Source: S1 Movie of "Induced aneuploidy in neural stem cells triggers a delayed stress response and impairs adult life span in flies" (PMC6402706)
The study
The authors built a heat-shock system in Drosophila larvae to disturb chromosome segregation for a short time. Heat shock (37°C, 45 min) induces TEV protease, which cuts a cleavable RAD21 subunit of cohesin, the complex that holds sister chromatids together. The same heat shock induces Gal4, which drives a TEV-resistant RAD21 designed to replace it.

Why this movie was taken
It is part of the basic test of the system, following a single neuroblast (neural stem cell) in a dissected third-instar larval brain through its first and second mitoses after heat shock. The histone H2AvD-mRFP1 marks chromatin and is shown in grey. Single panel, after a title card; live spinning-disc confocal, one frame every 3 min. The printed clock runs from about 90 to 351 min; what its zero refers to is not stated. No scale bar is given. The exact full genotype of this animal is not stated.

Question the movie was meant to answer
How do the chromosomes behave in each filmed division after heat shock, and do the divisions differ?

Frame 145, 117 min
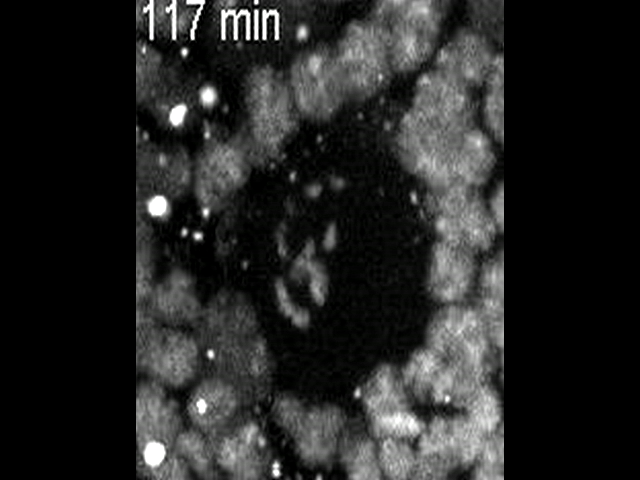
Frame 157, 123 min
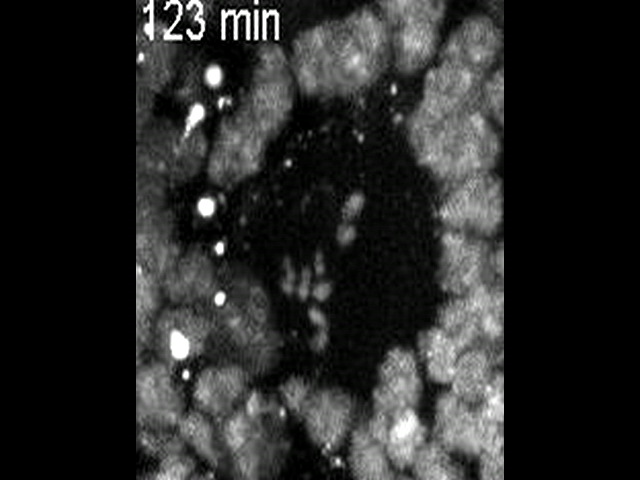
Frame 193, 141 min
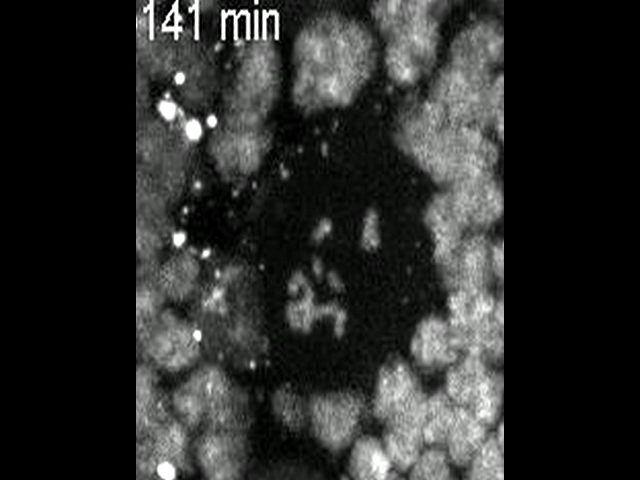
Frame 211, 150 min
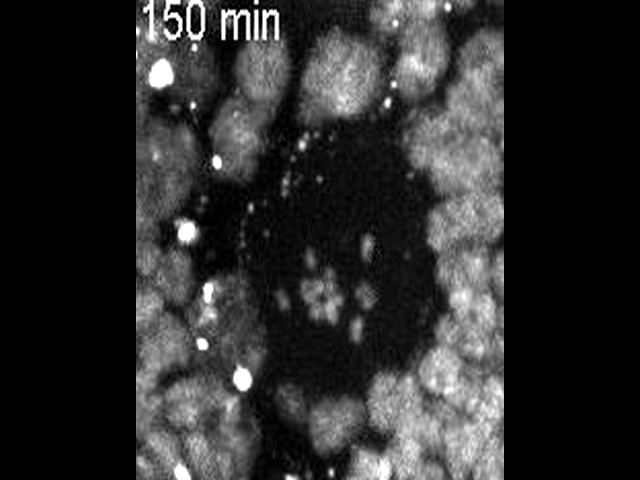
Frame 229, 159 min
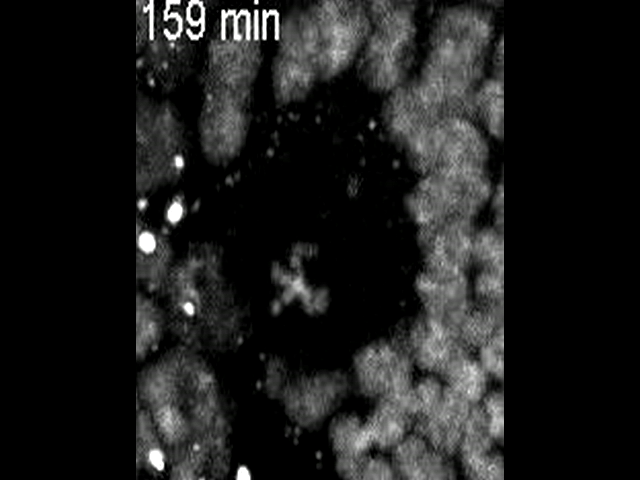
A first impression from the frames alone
Scattered chromatin repeatedly collects on one side and that side becomes the neuroblast nucleus. Seen: from about 117 min most visible chromatin lies in one part of the cell, with only isolated pieces elsewhere. It becomes a star at 159 min, a compact displaced mass at 162 min and a single nucleus by 165 min, with no comparable second set in this plane. Established: fly neuroblasts have unequal centrosomes and asymmetric spindles. Inference: chromatids without opposing sisters may be captured preferentially by one pole, so the stem cell could keep most chromosomes and the daughter few. That would make inheritance biased rather than random.

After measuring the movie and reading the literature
One-sided chromosome cluster; biased inheritance not shown
In one fly neural stem cell whose chromosome copies came apart too early, most copies in view gather near one end and form its next nucleus, but in four other cells the stem cell's share was larger in at most two, so this film gives no good reason to think stem cells keep more than half.

The deciding test, counting centromeres in both daughters through full depth with a labelled centrosome, cannot be run on these movies. What follows tests only whether this film is evidence for biased inheritance.

When cohesin is cut before mitosis, sister chromatids enter division as singles. With no sister pulling the other way they are drawn to poles and shuffled while the checkpoint delays exit. The reader saw nearly all visible chromatin on one side of a neuroblast, saw that side become the stem-cell nucleus, and asked whether stem cells keep most chromosomes.

The observation is real in this one cell and view. From 129 to 156 min 71-100%, usually 85-95%, of in-plane signal lies on the side of the future nucleus. It becomes a star at 159 min, a compact mass at 162 min and a small nucleus by 165 min. It is one persistent cluster rather than repeated gathering.

The inference is not supported. First, at 159 min the image jumps by about 25 by 16 pixels and its brightness scale changes, just before exit, so a daughter set could be missed. Second, keeping 12-14 of 16 chromatids predicts 1.5-1.75 times the histone signal before the next mitosis; the measured ratio is 1.05-1.13 at comparable stages. This is crude: one plane, two later values, and 1.40 if the earliest value is the baseline. Third, in S2 all four measurable first divisions end in two masses, and the stem cell has the larger one in two of four by outlined mass or one of four by aperture. Four cells exclude neither chance nor a small bias.

Against my reading, the final mass is at least 78% of the in-plane signal seen during the arrest, though compaction and the view change confound that comparison.

The source paper covers most of the rest. It describes pole-to-pole shuffling, shows two masses in Fig 2A and compares neuroblast FISH with a 50:50 binomial. My reading of its 8 h bars gives means of 2.05, 2.05 and 2.15 for II, III and X, or 51-54% of four chromatids. Selection and second faulty divisions blur this, so a few per cent of bias remains possible; a strong one is unlikely.

Related pole biases are known for human centrosome age and neuroblast interphase centromeres. I found no comparison of both daughters after cohesin loss, in open literature only. Ordinary shuffling seen through an incomplete view is the best account; its microtubule cause is inferred.

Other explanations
1. Strong general stem-cell bias (75% or more): about 0.03. For: 85-95% of in-plane signal on one side and final mass at least 78% of in-plane total, 1 cell. Against: 2 of 4 (or 3 of 4 by aperture) S2 cells go the other way; FISH means near 2.
2. Unequal share in this one cell by chance: about 0.10. Random sharing gives one named daughter 12 or more of 16 with P=0.04, either daughter 0.08. Against: nuclear ratio 1.05-1.13, a weak single-plane measure.
3. Slight stem-cell bias (51-55%): about 0.06. For: FISH 0.51-0.54 for II, III and X. Against: chromosome IV 0.41 (controls also read low), S2 geometric mean below 1, selection against cells lacking a chromosome.
4. Monopolar or offset spindle: about 0.03. Against: the cell exits and next divides normally, and the four S2 cells form two masses. No spindle label, so not tested directly.

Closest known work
PMC6402706 (source; opened at passages): nearest. Same movie and system; reports shuffling and compares stem-cell karyotypes with a 50:50 binomial. It does not compare the two daughters; that comparison is all that would be new.
PMC4579388 (opened at passages): in human cells non-disjoined chromosomes stay with the old centrosome 85% of the time. Same idea; differs in cell type, symmetric division, and paired not single chromatids.
PMC9485224 (opened at passages): fly neuroblast centromeres are tethered to the apical centrosome in interphase and early mitosis. A possible source of asymmetry; does not test free chromatids.
PMC6168270 (opened; only abstract passages returned): acute cohesin loss and random segregation; not an asymmetric-division test.

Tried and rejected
- Comparing the 162 min mass (1558) with the second-anaphase neuroblast set (1653): similar but uninformative, since the second set should equal what was inherited the first time.
- Finding the daughter set at 162-168 min: faint ovals at lower right and right edge could not be told from neighbours.
- S2 ratios at an earlier time point: A 1.45 (aperture 0.94), B 0.53, D 0.89, E 0.64 (aperture 0.32); they depend on method and time, so only the lack of a common direction is used.
- S2 cell C: ratios 0.50-0.57 (aperture 0.72-0.75) at 233-237, before anaphase, final partners ambiguous; cell F: partner not followed. Neither counted.
- Neuroblast and daughter in S2 were assigned by eye from which nucleus enlarged.
- First registration script failed, repeated in a check. Leaked segmentations of second-G2 nuclei were dropped.

